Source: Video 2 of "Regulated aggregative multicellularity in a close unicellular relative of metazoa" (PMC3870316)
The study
Capsaspora owczarzaki is a single-celled amoeboid protist, first isolated from a freshwater snail, and a close unicellular relative of animals. The authors examine its life cycle in culture with microscopy and flow cytometry, and compare gene expression and alternative splicing between stages by RNA-Seq.

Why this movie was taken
It is part of the basic description of how the cells behave in culture. It is a single-panel, low-magnification, greyscale time-lapse of a field of many cells, apparently by transmitted light; no fluorescent marker or drug is indicated. The small dark dots are cells. The paper grows the cells axenically in ATCC medium 1034 at 23°C, but does not state the exact conditions, culture age or microscope for this movie. The printed clock runs from 10:46:32 to 12:48:02 on 22/10/2009, about 2 h; the frame interval is not stated (roughly 30 s if the distinct frames are evenly spaced). Scale bar 75 µm. The black side borders are not part of the image.

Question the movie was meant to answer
How do the positions and arrangement of the cells in the field behave over time, if they change at all?

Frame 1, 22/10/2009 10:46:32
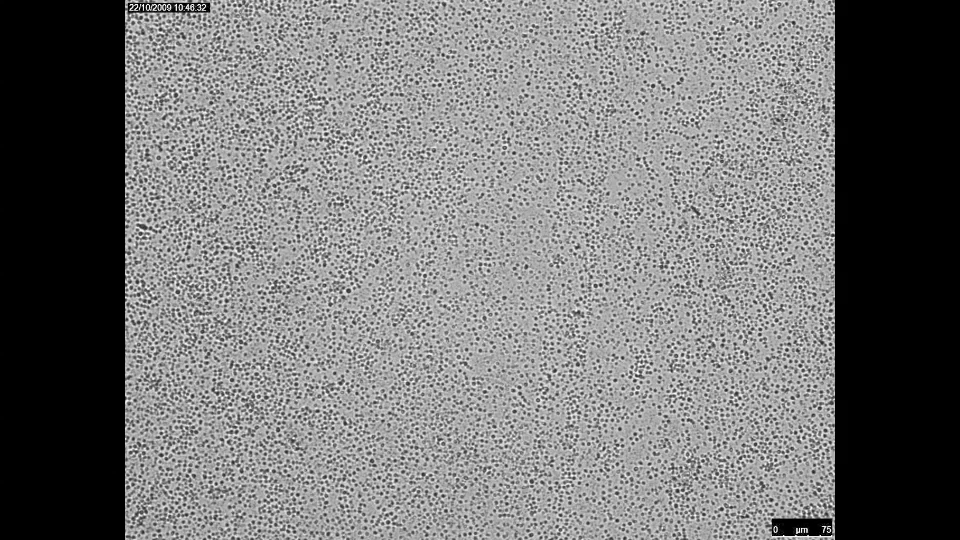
The system is a dense population of *Capsaspora owczarzaki*, in which each dark dot is one whole organism a few micrometres across. From other work, growing cells crawl on the substrate as amoebae with long, thin, actin-based filopodia. They can also retract these and round up into walled-off cysts, or gather into aggregates held together by secreted extracellular material. The genome encodes integrins and other adhesion proteins once thought to be specific to animals, so how these cells meet, stick or stay apart bears on how animal multicellularity arose. This movie asks whether the cells keep their places over about two hours or rearrange.

At the start the population is still mostly single cells. Thousands lie in what looks like one layer, with clear medium between most neighbours. Density is uneven, with crowded patches and loose strings of touching cells beside sparser gaps, but no compact multicellular clumps. This patchiness could come from uneven settling, local division or early attraction between cells, and one frame cannot separate these. The cell bodies look compact and round, but filopodia are too thin to resolve at this magnification, so adherent amoebae, detached cells and cysts cannot be told apart by shape. Movement and lasting contacts will be more informative.

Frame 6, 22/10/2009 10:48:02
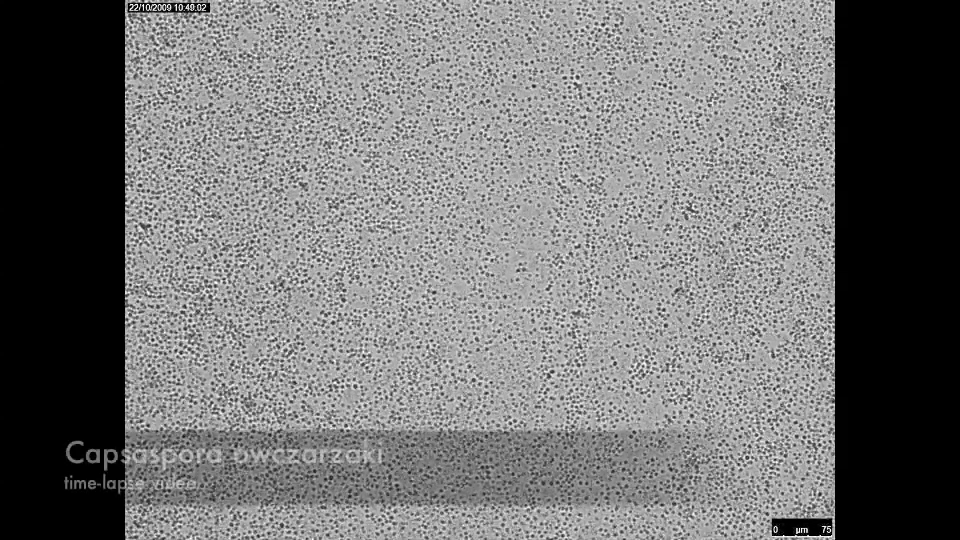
The *Capsaspora* cells are moving individually while the population stays dispersed over two and a half minutes (the printed clock now reads 10:49:02). Most cells are still separate, and the crowded patches and the thinner middle persist. From one half-minute to the next, most cells have a match close by, typically a little over 1 µm away, and by the end of the interval most have left their starting places. The layer as a whole does not drift, so neither flow nor stage movement is carrying them.

One strip behaves differently. A straight band of cells and particles, about 55 µm wide, crosses the field beside the thinner middle, and its members shift only about half as far as cells elsewhere. They are probably held by a scratch or line in the dish, though the frames do not show what it is. Short filopodial crawling steps would explain the movement outside the band, but unattached cells jostled by thermal motion could take steps of similar size. No group has compacted, so there is no evidence yet that cell contacts have become lasting adhesion.

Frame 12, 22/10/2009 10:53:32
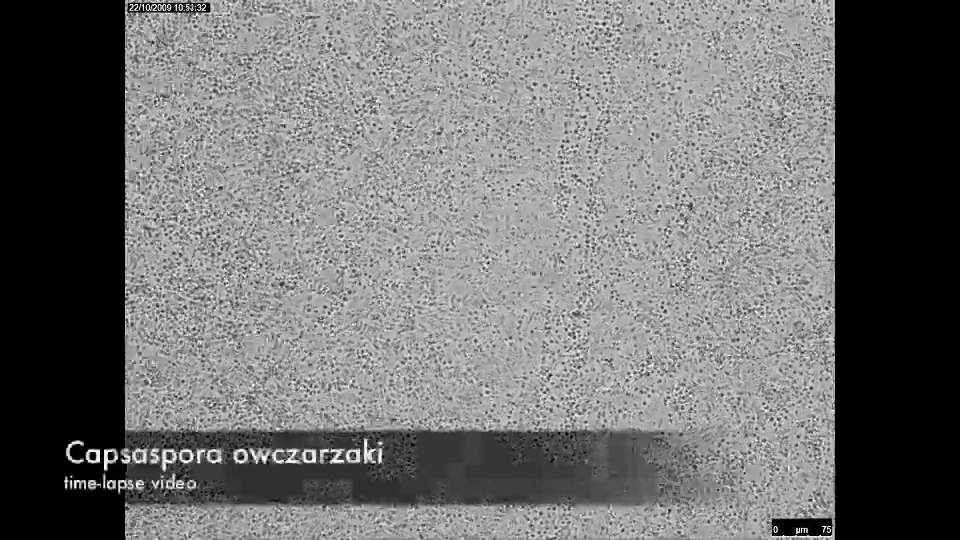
The *Capsaspora* population is still a dispersed layer of single cells about three minutes later, with no sign that neighbours are being drawn into stable groups. The crowded side, the thinner middle and the straight band of less mobile cells beside it all persist, and a loose dense patch near the far edge of the field holds its place. This argues against bulk flow sweeping the whole layer along.

Between these fixed points the cell pattern keeps changing, so individual cells are probably still shifting over short distances. Crawling by filopodia would fit, but weakly attached cells jostling in the medium would too. The cells' fainter, smeared and streaked look is video compression, so it should not be read as cell loss, lysis or elongation. If adhesion is beginning at contacts, it has not yet gathered cells or widened the spaces between groups.

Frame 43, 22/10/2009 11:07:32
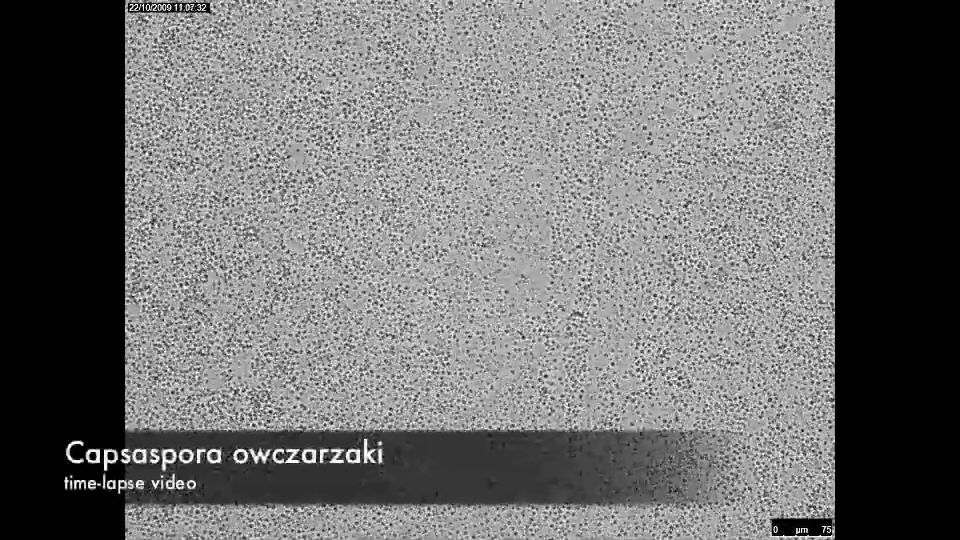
The *Capsaspora* population remains a layer of mostly single cells after another fifteen minutes, so about twenty-one minutes of close crowding have not produced visible aggregation. The densely populated side and the thinner middle persist. Away from the band, small gaps and short chains of neighbours change without growing steadily into clusters, and the fine pattern of cells is almost wholly renewed within about five minutes.

Contacts at this stage therefore seem mostly brief or weak. Small, undirected cell movements probably reshuffle neighbours while leaving the large-scale density pattern intact, although passive jostling is still possible. The straight band beside the middle zone keeps its position, and several dark cells or particles in it stay put for many minutes while cells on both sides move past. They are probably trapped or stuck there, so the band should not be read as an early aggregate. The clearer, rounder outlines mainly reflect recovery from compression, so they are not evidence of encystment or division. If the cells are making adhesive material, it has not yet pulled the layer together.

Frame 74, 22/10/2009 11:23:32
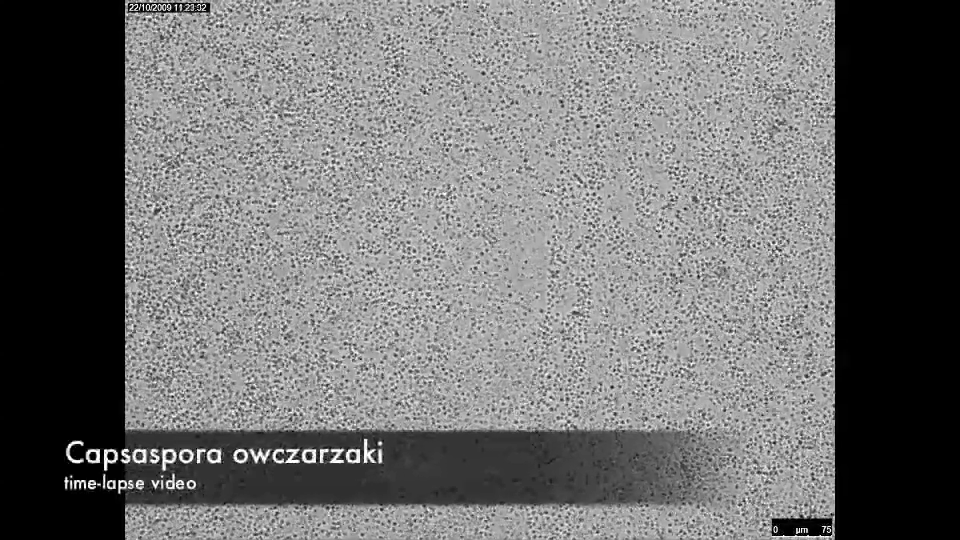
The *Capsaspora* cells keep exchanging neighbours without building aggregates, about thirty-seven minutes into the movie. Away from the band beside the thinner middle, the positions of individual cells become unrecognisable within about five minutes, and they do so at the same rate as at the start and equally on the crowded side, in the middle and beyond it. The broad density pattern meanwhile persists. Short, undirected steps with weak, reversible contacts would explain this, though passive jostling of loosely attached cells remains possible. Directed gathering would instead be expected to make some groups grow and their surrounding spaces widen steadily, which is not seen. Small smooth clearings flicker on and off within a minute through compression, so they do not mark cells leaving, and the slightly patchier look now is not evidence of early clustering.

The band keeps its straight course and its slower-moving cells, as expected if it follows a lasting feature of the substrate such as a scratch.

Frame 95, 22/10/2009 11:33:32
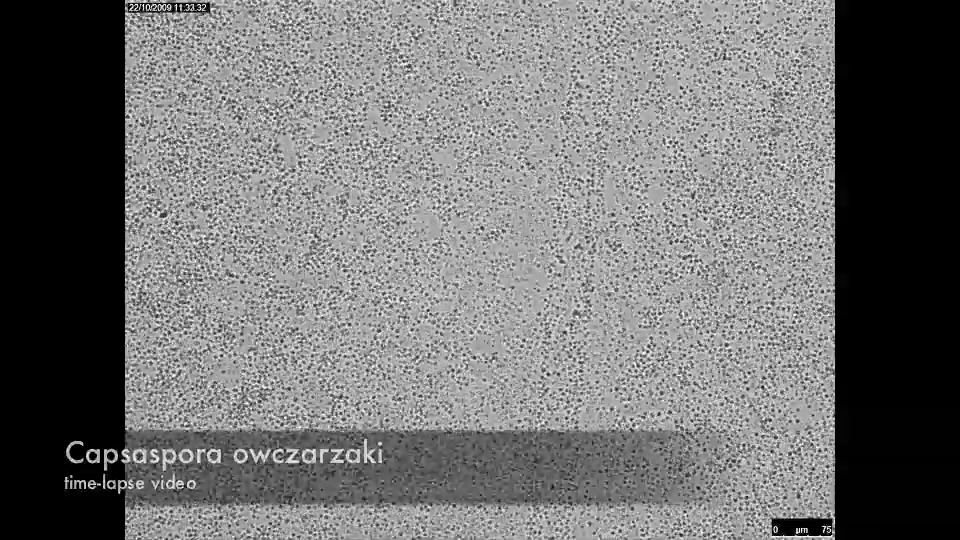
The *Capsaspora* population is still a dispersed layer of mostly single cells about forty-seven minutes in, with no net gathering over these ten minutes. The crowded side, the thinner middle and the fixed band beside it persist, and the dark clump near the far edge of the field keeps its place without clearly recruiting neighbours. Cells emerging beneath the fading caption were already there and are spread like those around them.

An unusually sharp view at 11:31 shows cells still stepping by a little over 1 µm per half-minute, the same as at the start. The cells have therefore neither settled nor sped up during three-quarters of an hour of crowding. Several small, smooth, cell-free patches are now scattered through the layer, but they come and go without a matching pile-up of cells at their rims, so many are probably compression blanking. Any adhesion between cells has not yet produced growing, compacting groups.

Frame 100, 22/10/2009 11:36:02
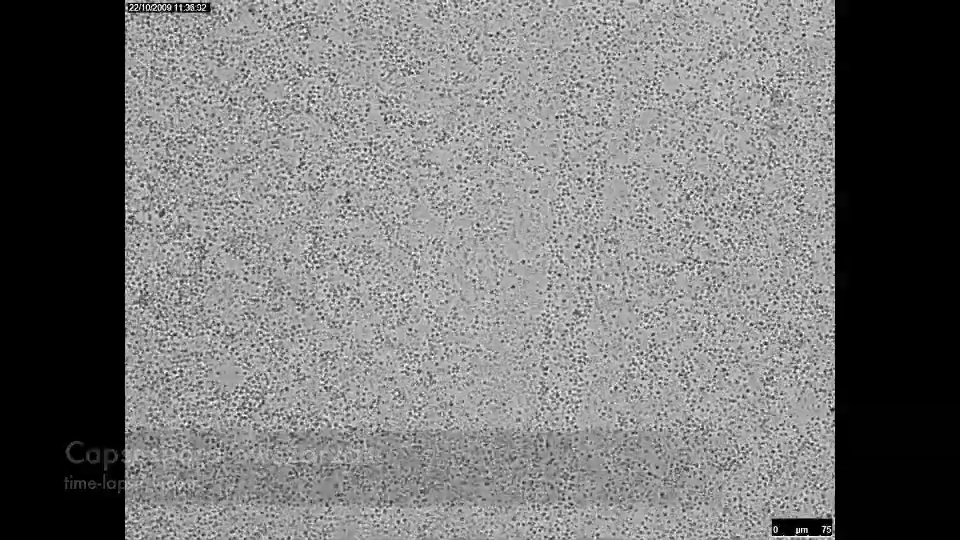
The *Capsaspora* population does not visibly reorganise over these two and a half minutes. Most cells are still separate, with the crowded side, thinner middle and neighbouring string of cells in place. Dark clumps on both sides of the field also hold their positions without gathering a growing ring of neighbours.

The middle zone looks emptier and the crowded side more broken into small groups, but this look alternates with a more even one from moment to moment as compression blurs the cells, so it is neither cell loss nor the start of clustering. Cells under the fading caption show no separate behaviour.

About fifty minutes in, crowding alone has therefore not been enough to pull cells into compact groups. Either their contacts remain weak and reversible, or any adhesion is too local to move neighbours together. These frames cannot decide between the two, since filopodia and secreted material are not resolved.

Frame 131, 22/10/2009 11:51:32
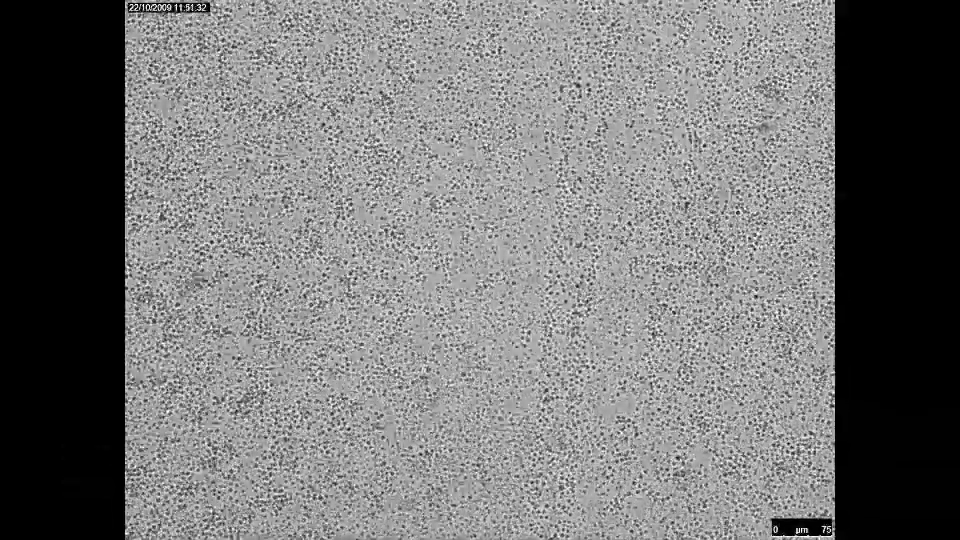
The *Capsaspora* cells are beginning to gather, about sixty-five minutes in, although most are still single. The layer has become steadily patchier since about 11:46, first on the crowded side, and by now the unevenness stands clearly above that of the first hour. The clump near the far edge and a dense patch low on the crowded side, both present at 11:36, look slightly darker and more distinct, and a few other faint foci share the crowded side with them. Cells meeting by short movements may now be leaving less often, as contacts through filopodia or secreted material begin to last.

Over the same minutes the cells between these foci begin to lose their places faster, again most clearly on the crowded side, while the band beside the thinner middle hardly changes. Cells may be moving more, or some may be coming loose and sliding over others; a slight change of focus could add to the effect. No cleared ring has opened around either group and no distant cells are being drawn in, so gathering is local and still faint. Whether these same groups keep growing will be the test.

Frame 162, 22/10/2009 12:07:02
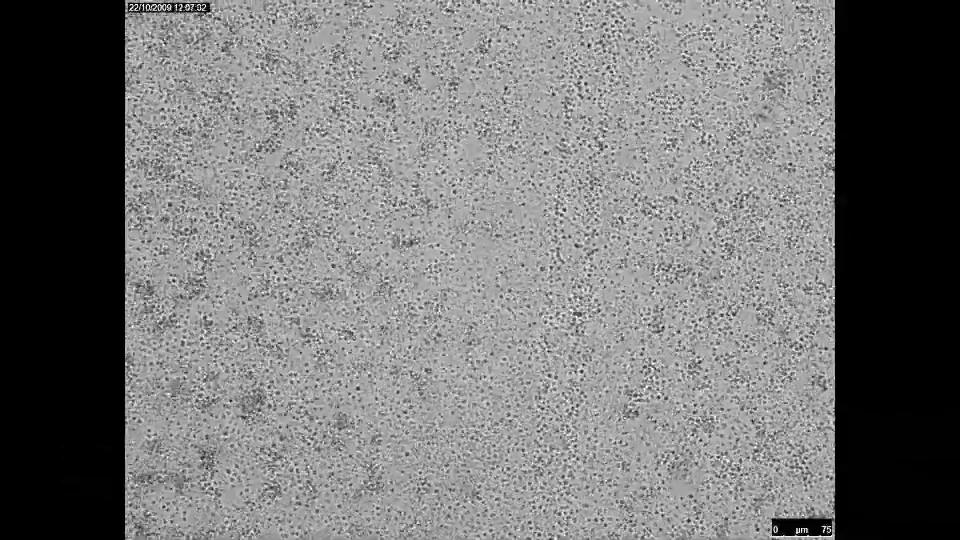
The *Capsaspora* cells are now gathering into multicellular groups, about eighty minutes in. The dense patch low on the crowded side, flagged at 11:51 as a possible early group, has stayed in place and become a compact, darker clump. Through the 11:50s other foci join it across the crowded side, and from about 12:04 smaller, looser ones become common beyond the middle zone. The same foci persist from moment to moment, so this exceeds compression flicker.

Many scattered foci appearing over about a quarter of an hour suggest local capture: cells meet by short movements, stick, and leave less often. The layer between foci has also become restless. Cell positions there are lost much faster than in the first hour, first on the crowded side and later beyond the middle, in the same order as the foci appear. Extra movement or loosening from the substrate could raise encounters, but cells joining groups would also disturb the layer, so cause and effect are open. Division is too slow to explain the foci, and one-way flow would not produce so many separate centres. In induced aggregation, retraction of filopodia that link neighbours pulls the cells together (PMC13171883); filopodia, matrix and adhesion proteins are not visible here. Most cells remain outside clumps, so aggregation is still early.

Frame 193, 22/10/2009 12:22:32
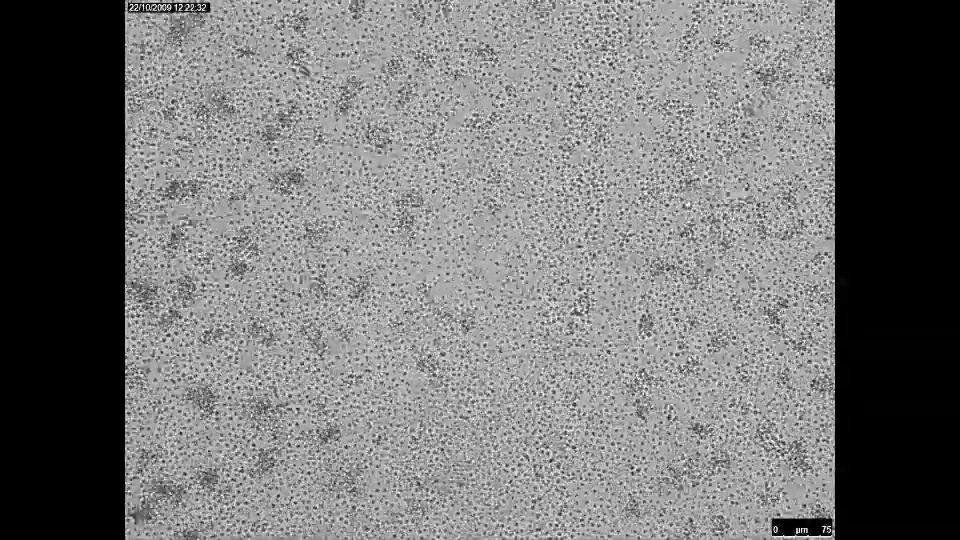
The *Capsaspora* aggregates are consolidating: over about fifteen minutes, loose foci have become fewer, darker, better-separated clumps. The crowded side leads, now with many clumps a few tens of micrometres across, while the opposite side follows with smaller ones and the sparse middle has few. Several clumps keep their positions from about 12:17 onward, so cell contacts now last for minutes.

Growth seems to combine capture of nearby cells with fusion of neighbouring groups: on the crowded side, two adjacent foci at 12:17 appear to join into one clump between them by about 12:20. The darkening suggests that cells are overlapping, probably drawn together by adhesion and pulling at contacts, though neither is visible. The early clump low on the crowded side has not outgrown its newer neighbours, which favours many local catchments over attraction to one centre.

Between clumps, many single cells remain fairly evenly spread, so recruitment is incomplete. Whether these cells lack adhesiveness or have simply not yet met a clump is unclear.

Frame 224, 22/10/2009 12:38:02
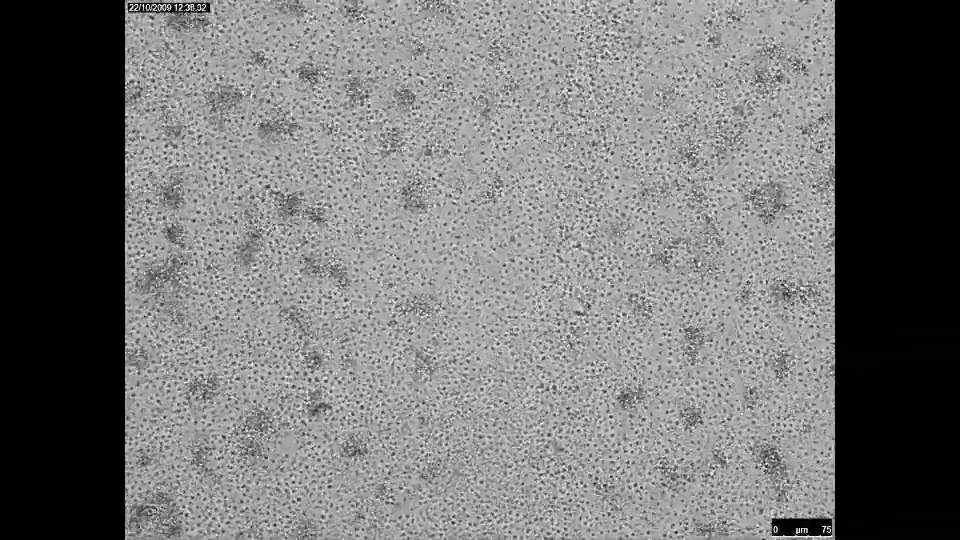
The *Capsaspora* aggregates are now enlarging largely by fusion, and the side that lagged has caught up. Near the outer edge of the crowded side, three neighbouring groups drew together from about 12:27 and by 12:30 formed one broad clump, which has persisted. Across the sparse middle, loose patches have become distinct clumps, including a rounded one that came together mainly after 12:33.

Neighbouring groups shift by different amounts and directions, some by a few tens of micrometres, so flow carrying the whole layer is a poor explanation. Cells at their margins probably bridge gaps and pull groups together, although adding cells to one flank would also shift a clump's centre. The clumps' dark, mottled interiors suggest cells piled at several heights. Their irregular outlines suggest that cells have not fully rearranged into compact spheres.

The middle still makes few clumps, consistent with encounter-limited aggregation. Many single cells remain between groups, so capture is incomplete; whether they could still join is unclear.

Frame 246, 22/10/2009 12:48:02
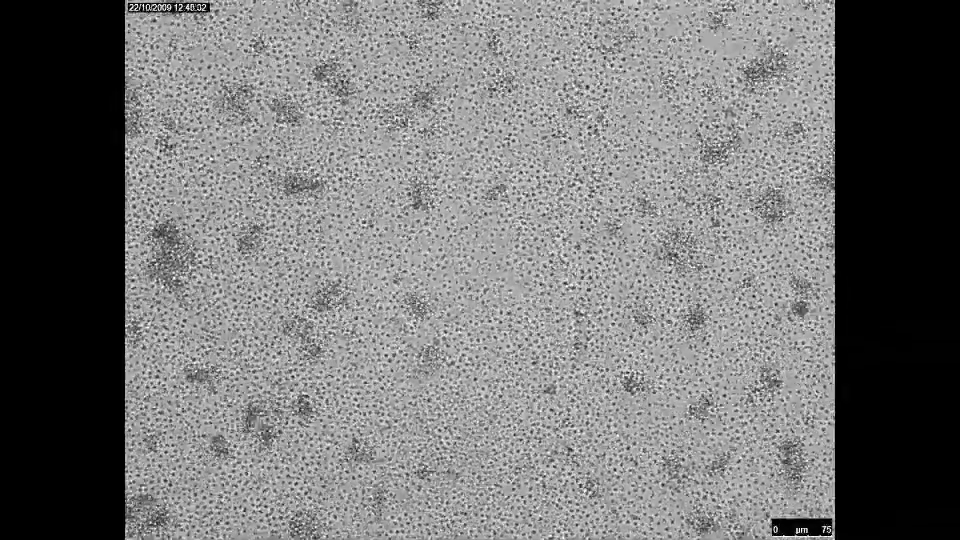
The *Capsaspora* aggregates continue to fuse and tighten to the end of the movie. Near the outer edge of the crowded side, three neighbouring groups converge. The upper two meet by about 12:41, then close on the broader third, which moves about 20 µm in the opposite direction. The chain they form shortens from roughly 170 to 95 µm in nine minutes, leaving one lobed clump. The upper group travels about 50 µm in ten minutes, most quickly at first. Nearby, a touching pair merges into one bar about 65 to 75 µm long, and beyond the sparse middle loose patches gather into denser clumps.

This opposed convergence favours groups pulling on each other through bridging cells over drift, though exchange of single cells at their margins could contribute. The shortening of the chain suggests that cells rearrange after contact, probably under adhesion and contractile tension. Fusion does not always follow contact: low on the crowded side, a two-lobed patch keeps its lobes about 35 to 40 µm apart throughout. Many single cells remain, spread evenly right up to the clumps, so over two hours a dispersed layer has become only a partly aggregated population.

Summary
*Capsaspora* cells can live singly or join into multicellular groups, and here a crowded, patchy layer of separate cells became partly aggregated in two hours. From 10:46 to about 11:45 the population stayed dispersed, so crowding alone did not bring immediate clustering. Cells shifted by a little over 1 µm per half-minute without common drift, except in one straight band where they were held nearly in place. From about 11:46 the layer grew patchier, and through the 11:50s foci multiplied across the crowded side, then more loosely beyond the sparse middle. The cells between them changed places faster over the same period. Cells probably met, stuck and left less often. By 12:22 these foci were darker, separate clumps with cells apparently overlapping. Neighbouring clumps drew together and fused, some converging from opposite directions, which suggests pulling through bridging cells. By 12:48 clumps ranged from small foci to a lobed mass roughly 100 µm long, with many single cells between them. Adhesion molecules, filopodia, matrix and contractile force were not visible, so the mechanism remains inferred.

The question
The cells do rearrange: a dispersed layer gathers into many separate clumps, which then enlarge and partly fuse. The movie answers this clearly for the population. Frames at 10:46, 11:07 and 11:36 show mostly single cells, 12:07 shows scattered early foci, and 12:48 shows distinct clumps. The spread of centres, the opposed movements and the lack of net drift argue against simple flow, and two hours is probably too short for division to explain the clumps. The answer is only partial for individual cells: short steps can be measured in the sharpest frames, but paths, contacts and recruitment cannot be followed. One field without a treatment cannot show what triggers aggregation, whether clumps are reversible or clonal, or what holds them together.

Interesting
1. Aggregation starts after about an hour's delay, and the layer becomes restless in step with it: positions between foci are lost faster from about 11:46, first on the crowded side, with partial recovery by the end. Cells may loosen or speed up and so meet more often, or joining groups may disturb the layer. Moderately sure of the timing, less of the cause, since cells overlying one another could look similar. Serum lipids start aggregation within seconds, without new protein synthesis (PMC13171883), so the delay needs another explanation, perhaps a cue that builds up. Test by tracking labelled cells while adding lipid or conditioned medium at set times.

2. At 12:48 the remaining single cells form a fairly even layer, without empty halos around clumps. Its density has fallen by roughly a fifth, and the crowded side now exceeds the middle by less than at the start. A mutually spaced, attached layer may hold a limited number of cells while the excess aggregates; alternatively, cells redistribute into the gaps. Low to moderate confidence, since focus and compression affect counts. Test with confocal stacks and mixed labelled cells at several densities.

3. Three clumps joined into a chain that shortened from roughly 170 to 95 µm in nine minutes, one group moving about 50 µm, fastest at first. Meanwhile a two-lobed patch nearby never fused. Cells may pull clumps together, then rearrange under tension. Retracting filopodia draw single cells together (PMC13171883) and calcium chelation loosens aggregates (PMC9170242). Moderately sure of convergence, less of force. Test with high-resolution actin imaging, actin or myosin inhibitors, and laser cutting of any bridges.

